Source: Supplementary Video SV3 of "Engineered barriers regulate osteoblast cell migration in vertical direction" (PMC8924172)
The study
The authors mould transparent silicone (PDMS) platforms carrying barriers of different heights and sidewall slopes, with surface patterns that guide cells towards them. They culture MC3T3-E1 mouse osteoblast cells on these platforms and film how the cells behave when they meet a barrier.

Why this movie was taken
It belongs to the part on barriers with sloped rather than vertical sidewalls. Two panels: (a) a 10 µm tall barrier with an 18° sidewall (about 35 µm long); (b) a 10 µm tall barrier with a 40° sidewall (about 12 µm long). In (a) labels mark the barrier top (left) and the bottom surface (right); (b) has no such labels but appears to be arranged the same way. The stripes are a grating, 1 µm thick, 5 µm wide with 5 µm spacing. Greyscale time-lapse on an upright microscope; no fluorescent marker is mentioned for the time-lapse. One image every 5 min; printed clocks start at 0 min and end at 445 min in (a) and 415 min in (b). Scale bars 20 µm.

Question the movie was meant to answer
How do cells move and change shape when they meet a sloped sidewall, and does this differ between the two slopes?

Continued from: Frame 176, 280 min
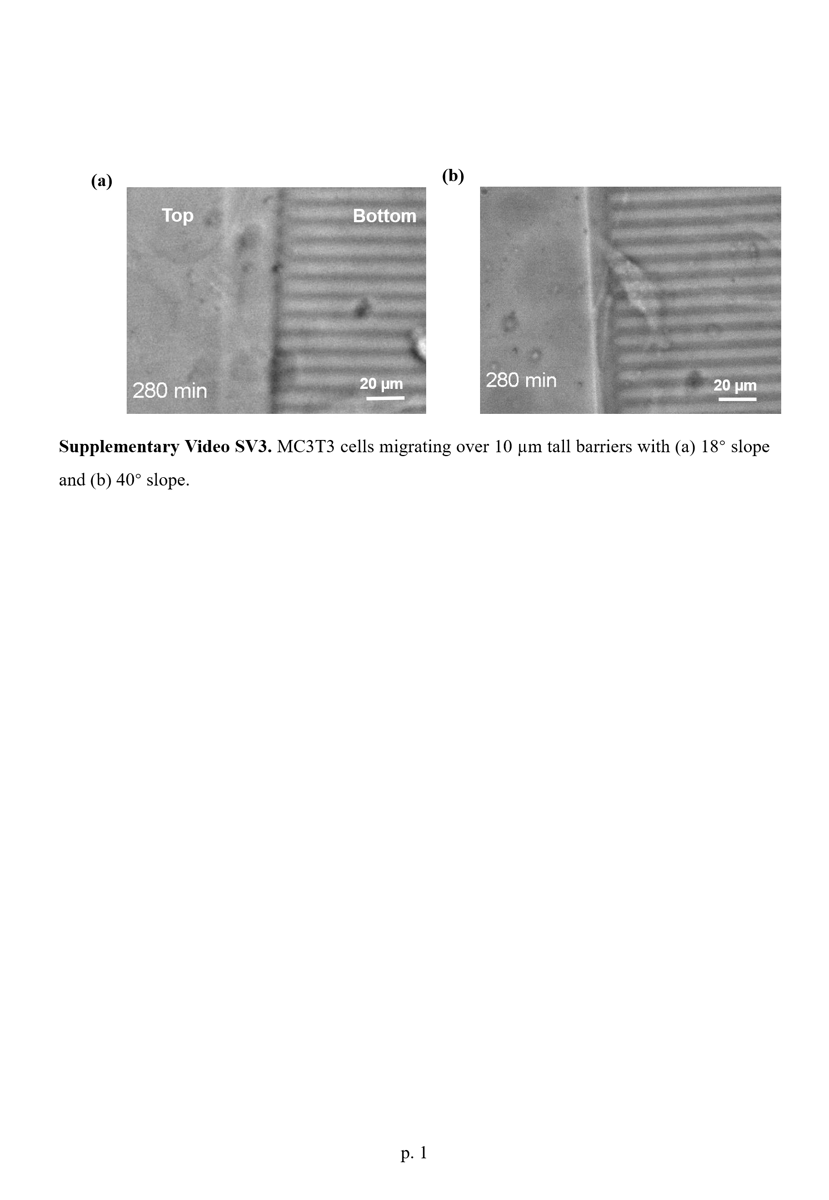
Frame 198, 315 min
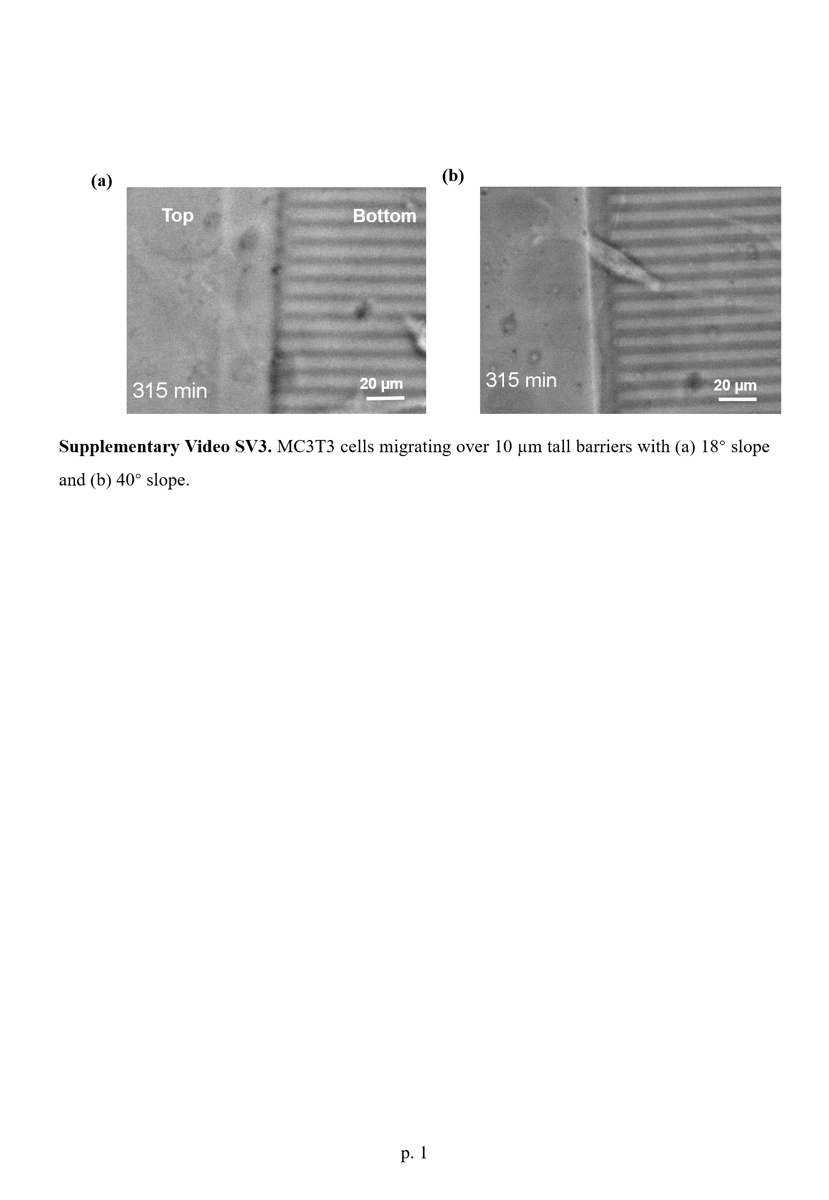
The osteoblast on the 40° slope commits uphill: it firms its front on top and then releases its rear. By 285-290 min the thin lamella past the rim gains ruffles and forks, about 25 µm out, while the lower process is still stretched over the grating. That process is then drawn in by about 25 µm between 290 and 295 min, leaving a club-shaped body held at the rim. The order suggests that the front gripped first and that the rear adhesions failed under myosin tension. By 300 min the lamella is thicker and brighter at its tips, and by 315 min it is branched and nearly 30 µm out, so released tension or membrane may have helped it grow. The body thins into a straight spindle down the sidewall, and from about 300 min a fine strand joins its tail to the lower daughter's process. Crossing is under way but incomplete.

On the 18° ramp, the cell's granular cytoplasm moves on to about 8 µm past the convex bend, and only a thin strip remains on the incline, so most of its body has crossed. The refractile cell on the grating below extends a pointed process obliquely toward the ramp, suggesting attachment and spreading.

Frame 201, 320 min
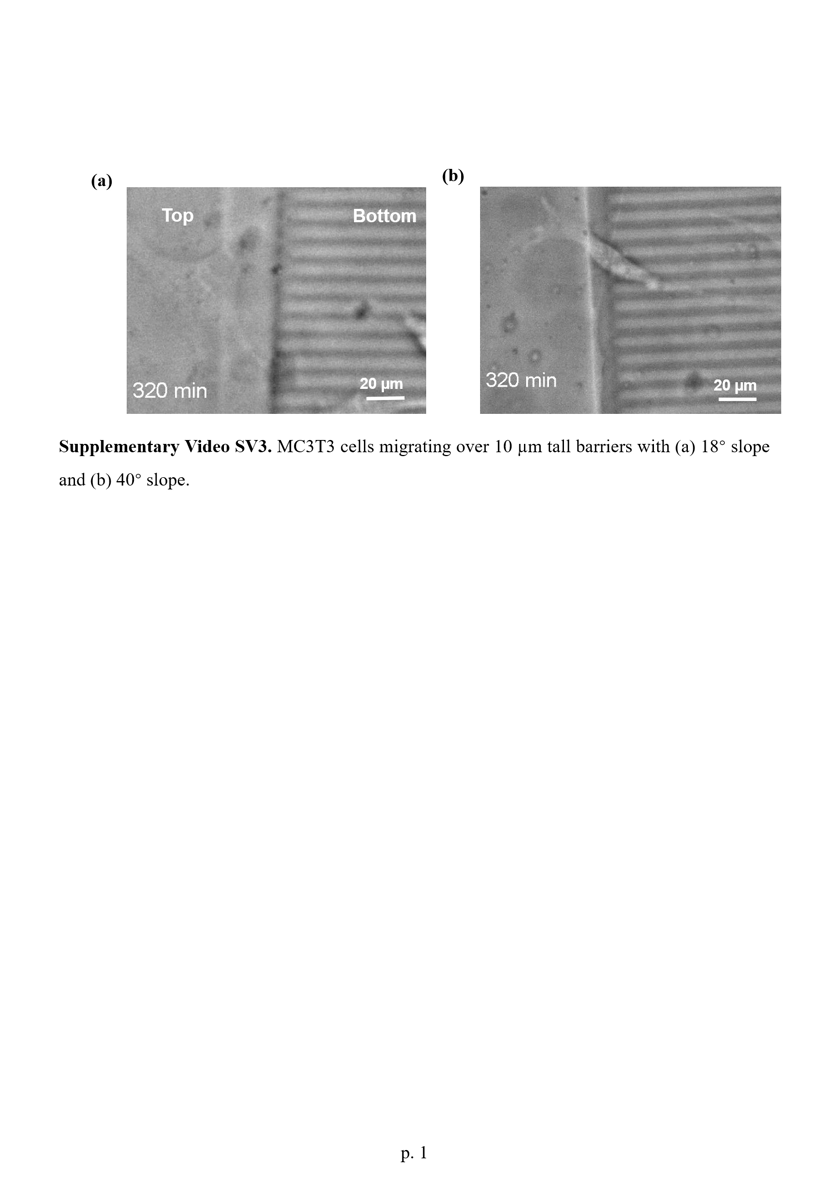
The osteoblast on the 40° slope keeps building its front on top. The lamella past the rim is a branched fan, its farthest thin branch now about 35 µm out, up from nearly 30 µm. A smooth, concave margin sweeps from that branch back to the rim, as expected if actin under myosin tension is strung between new adhesions on top and the hold at the convex bend. The tail's thick end stays about where it was on the grating, and the fine strand beyond it runs on to the lower daughter's tapered process. That strand may be a retraction fibre or a thin cell-cell contact, and it could anchor the rear. Granular cytoplasm still fills the sidewall, so the bulky body, probably including the nucleus, has yet to cross.

On the 18° ramp, the cell shows no clear step in these five minutes: its granular cytoplasm lies on top just past the convex bend, with a thin remnant along the incline. The refractile cell on the grating keeps its pointed process without extending it further.

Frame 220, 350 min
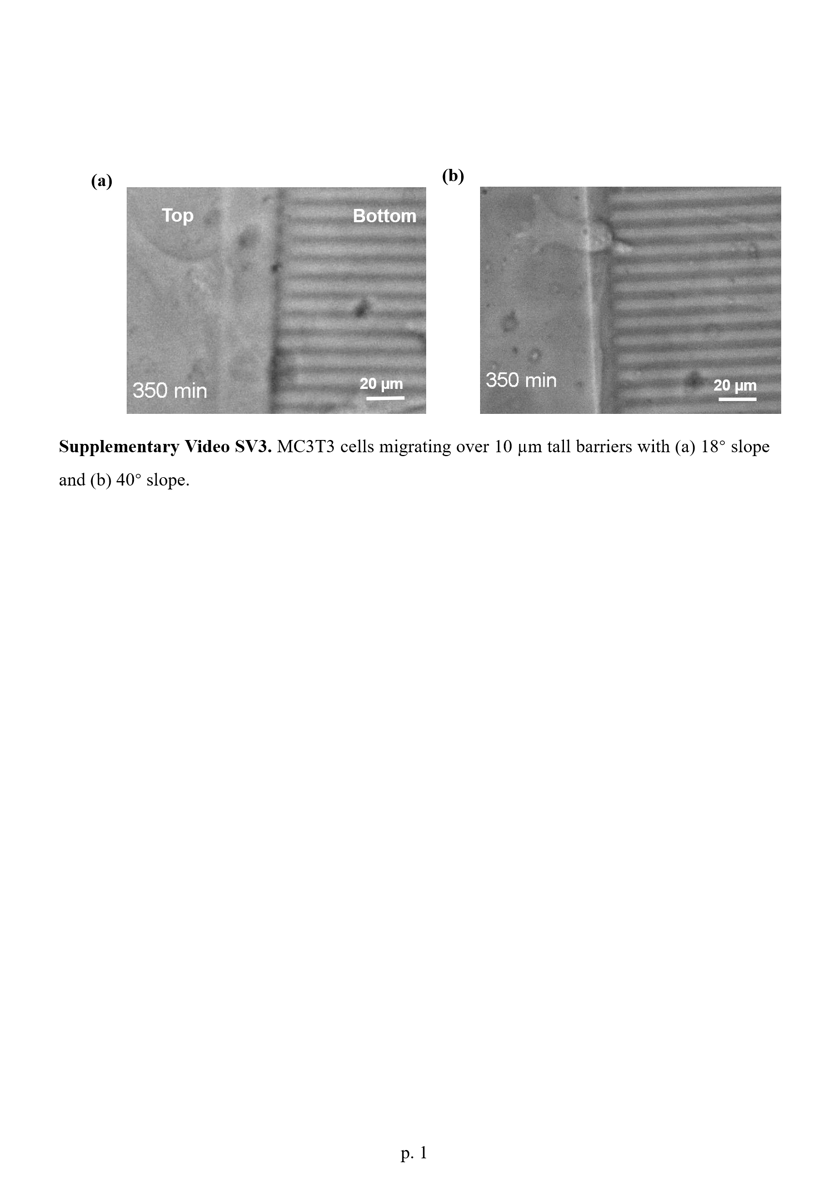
The osteoblast on the 40° slope stretches between two levels, then recoils onto the rim as its rear lets go. From 320 to 345 min its lower end grows outward rather than following the front: the tail thins and lengthens obliquely across the ridges from about 25 to nearly 60 µm past the foot, while the bulk gathers on the sidewall and at the rim. It lengthens along the same line as the strand to the lower daughter, so the neighbour may be pulling it or guiding it; the grating's own anchorage could also do this. By 350 min nearly all of that tail is gone, leaving a stub at the foot and a rounded, thick body, probably containing the nucleus, astride the rim. Such abrupt loss suggests that adhesions failed under stored tension, probably elastic recoil plus myosin contraction. The forked front holds about 40 µm onto the top, so the upper anchorage won.

On the 18° ramp, the cell's granular cytoplasm advances from about 9 to 12 µm past the convex bend between smooth, concave margins. A narrow strip is all that still lies on the incline. The refractile cell below has largely withdrawn its pointed process.

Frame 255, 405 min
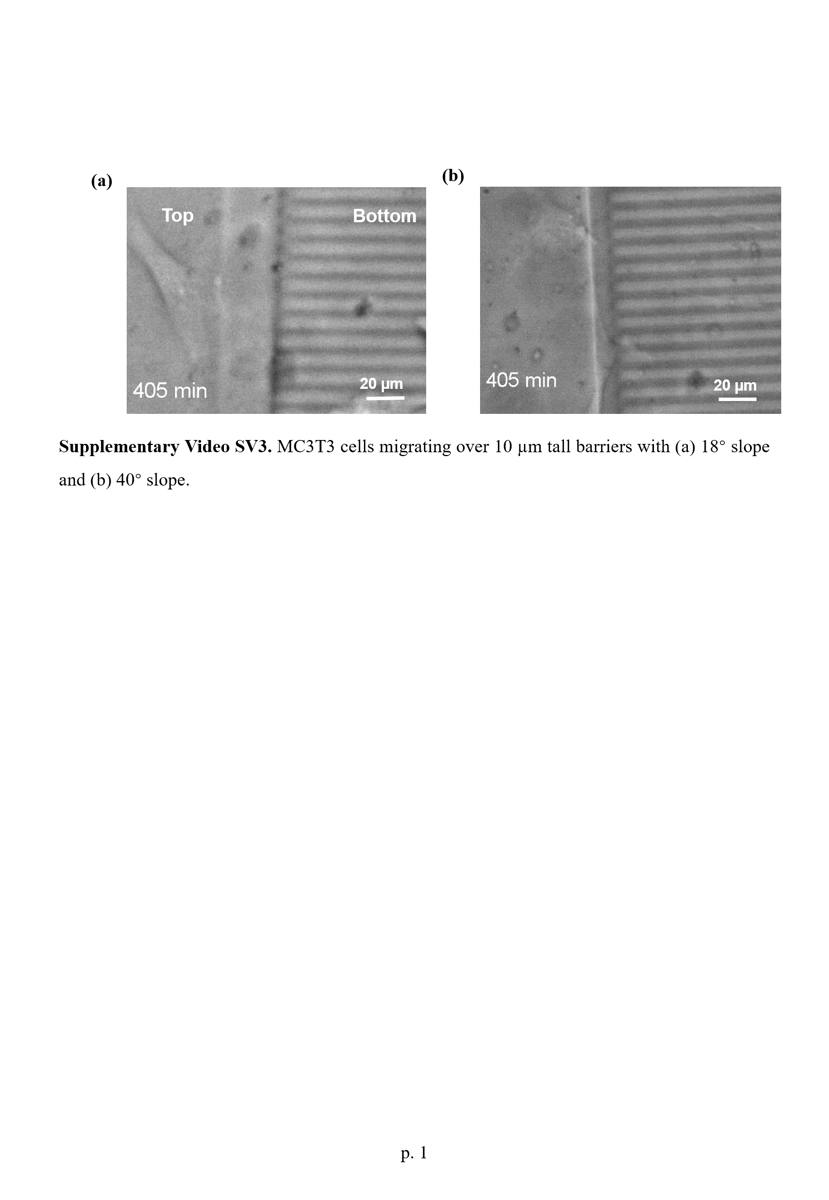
The osteoblast on the 40° slope completes its crossing. The stub at the foot is gone by 355-360 min, when a smooth, rounded rear still overhangs the rim; by 375-380 min nearly the whole thick body lies on top. Myosin probably pulled the cytoplasm and nucleus past the convex bend toward the front adhesions. The front then shortens, leaving a compact body about 25-30 µm across by 385 min, which becomes fainter by 405 min, consistent with flattening. Having crossed, it pauses beside the rim. The second cell, still drawn out along the upper sidewall, puts a process onto the grating from 390 min that lengthens to about 25 µm by 405 min, so it is turning back toward the ridges rather than following.

On the 18° side, the same cell completes its passage more gradually. Its granular cytoplasm moves from about 12 to more than 20 µm past the convex bend, its body draws into two arms with straight or concave sides, and its last thin strip shortens along the incline and slips over the bend at about 400-405 min. Rear release is thus a slow peel rather than a recoil. The dark ovals left on the bare incline are marks in the substrate, not parts of the cell.

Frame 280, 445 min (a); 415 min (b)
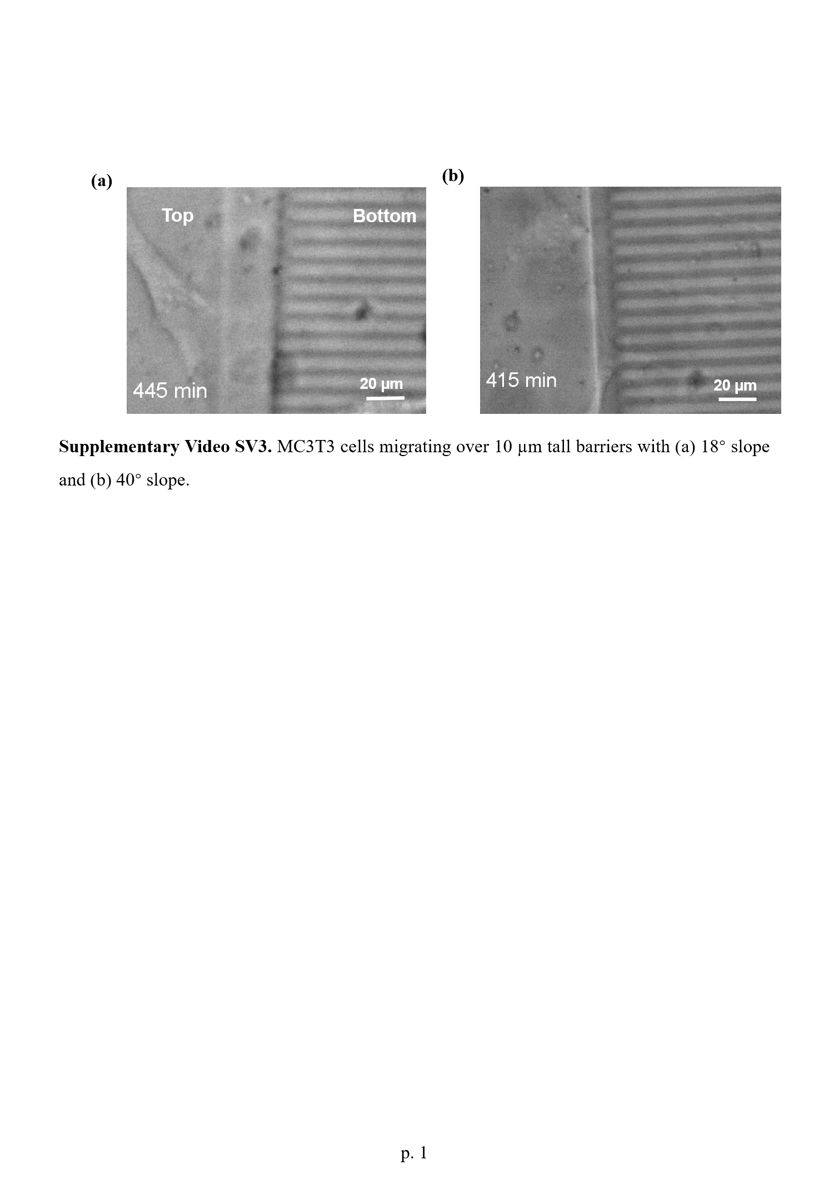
The osteoblast on top of the 18° barrier gathers in the last of its rear. The bright strip that slipped over the convex bend shortens into a compact, bright-flecked stub by 420-430 min, and this draws away from the bend, from about 3 to nearly 15 µm past it by 445 min, merging with the cell. Myosin is probably pulling in the trailing edge after its last adhesions on the incline let go. The two-armed body keeps straight or concave margins, which suggests tension between distant adhesions, and granular cytoplasm lies between them about 30 µm from the bend. The incline is now free of the cell, so crossing is complete, though the cell lies obliquely on top and shows no rapid onward run.

On the 40° side, filmed only to 415 min, the crossed cell remains faint and shows no clear advance. The second cell keeps its extension on the ridges, thinner and more branched than before, while its body stays on the sidewall with a concave margin at the foot, suggesting tension across the concave corner.

The movie supports crossing on both slopes, but one cell on each cannot establish a difference in speed.

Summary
MC3T3-E1 osteoblasts crawl by actin-driven protrusion, integrin anchorage and myosin contraction; none of these molecules is labelled here, so their roles are inferred. Climbing means moving anchorage and the bulky body past a concave foot and a convex rim.

On the 18° slope, a cell pushed a lamella onto the ramp by 30-40 min, lost its tail on the grating at 95 min and lay lengthwise along the incline. It kept a front on top from about 110 min, reaching 35 µm past the bend by 220 min and nearly 50 µm by 255 min. Its granular cytoplasm crossed the bend at about 245 min, and its last strip left the incline at about 400-405 min.

On the 40° slope, a cell stretched an edge to the rim from about 25 min and was drawn onto the sidewall from 75 min. It held a process on top at 120-195 min, withdrew by 200 min and moved its bulk back onto the grating by 240-250 min. A thin front returned to the top from 255-265 min and forked by 290 min, before the rear let go at 295 min. A new tail stretched out, then collapsed at 350 min, and the body had crossed by about 375-380 min. A second cell stayed along the sidewall behind it. A division occurred near this slope at 35-40 min.

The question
The movie answers partly. Cells climbed both slopes with the same elements: a thin front over the rim, a body turned for a time along the slope, then rear release. They differed in course. The 18° cell kept its upper front and passed over gradually, peeling its rear off slowly. The 40° cell gained, lost and regained the top (185, 200 and 265 min), changed between wedge, spindle and club shapes, and ended with a sudden recoil (345-350 min). Both crossings ended at similar times, about 405 and 380 min. With one cell per slope, and neighbours touching the 40° climber, this cannot establish that slope changes speed, success or shape. On other patterned steps, MC3T3-E1 cells on gratings took 309 min to climb 20° and 235 min to climb 40°, although they moved more slowly on the steeper slope (PMC13413221); those counts excluded cells that met neighbours.

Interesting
1. The front precedes rear release on the 40° slope: a faint lamella was on top from 265 min and forked by 290 min, the rear let go by 295 min, and the front was thicker at 300 min. Upper adhesion may load the rear until it fails. In matrix-guided cells, low membrane tension at the rear promotes its retraction (PMC6863396). Confidence is moderate for the order, low for the cause. Cut tails by laser, or inhibit ROCK, while imaging paxillin and F-actin.

2. Both climbers turned lengthwise along the slope (18°: 95-300 min; 40°: 75-110 min). Stress fibres may avoid bending over the convex edge; adherent cells on smooth curved surfaces avoid convex regions and settle in concave ones (PMC6162274). The end of the grating could instead remove their guidance. Confidence is moderate for the posture, low for the cause. Compare actin orientation on slopes with and without gratings.

3. A neighbour may have held the 40° cell back: a fine strand joined its tail to a daughter cell from about 300 min, the tail lengthened along that line to nearly 60 µm, and it was lost by 350 min. Grating adhesion alone could also explain this. Confidence is low. Image membrane and N-cadherin labels, and cut the strand.

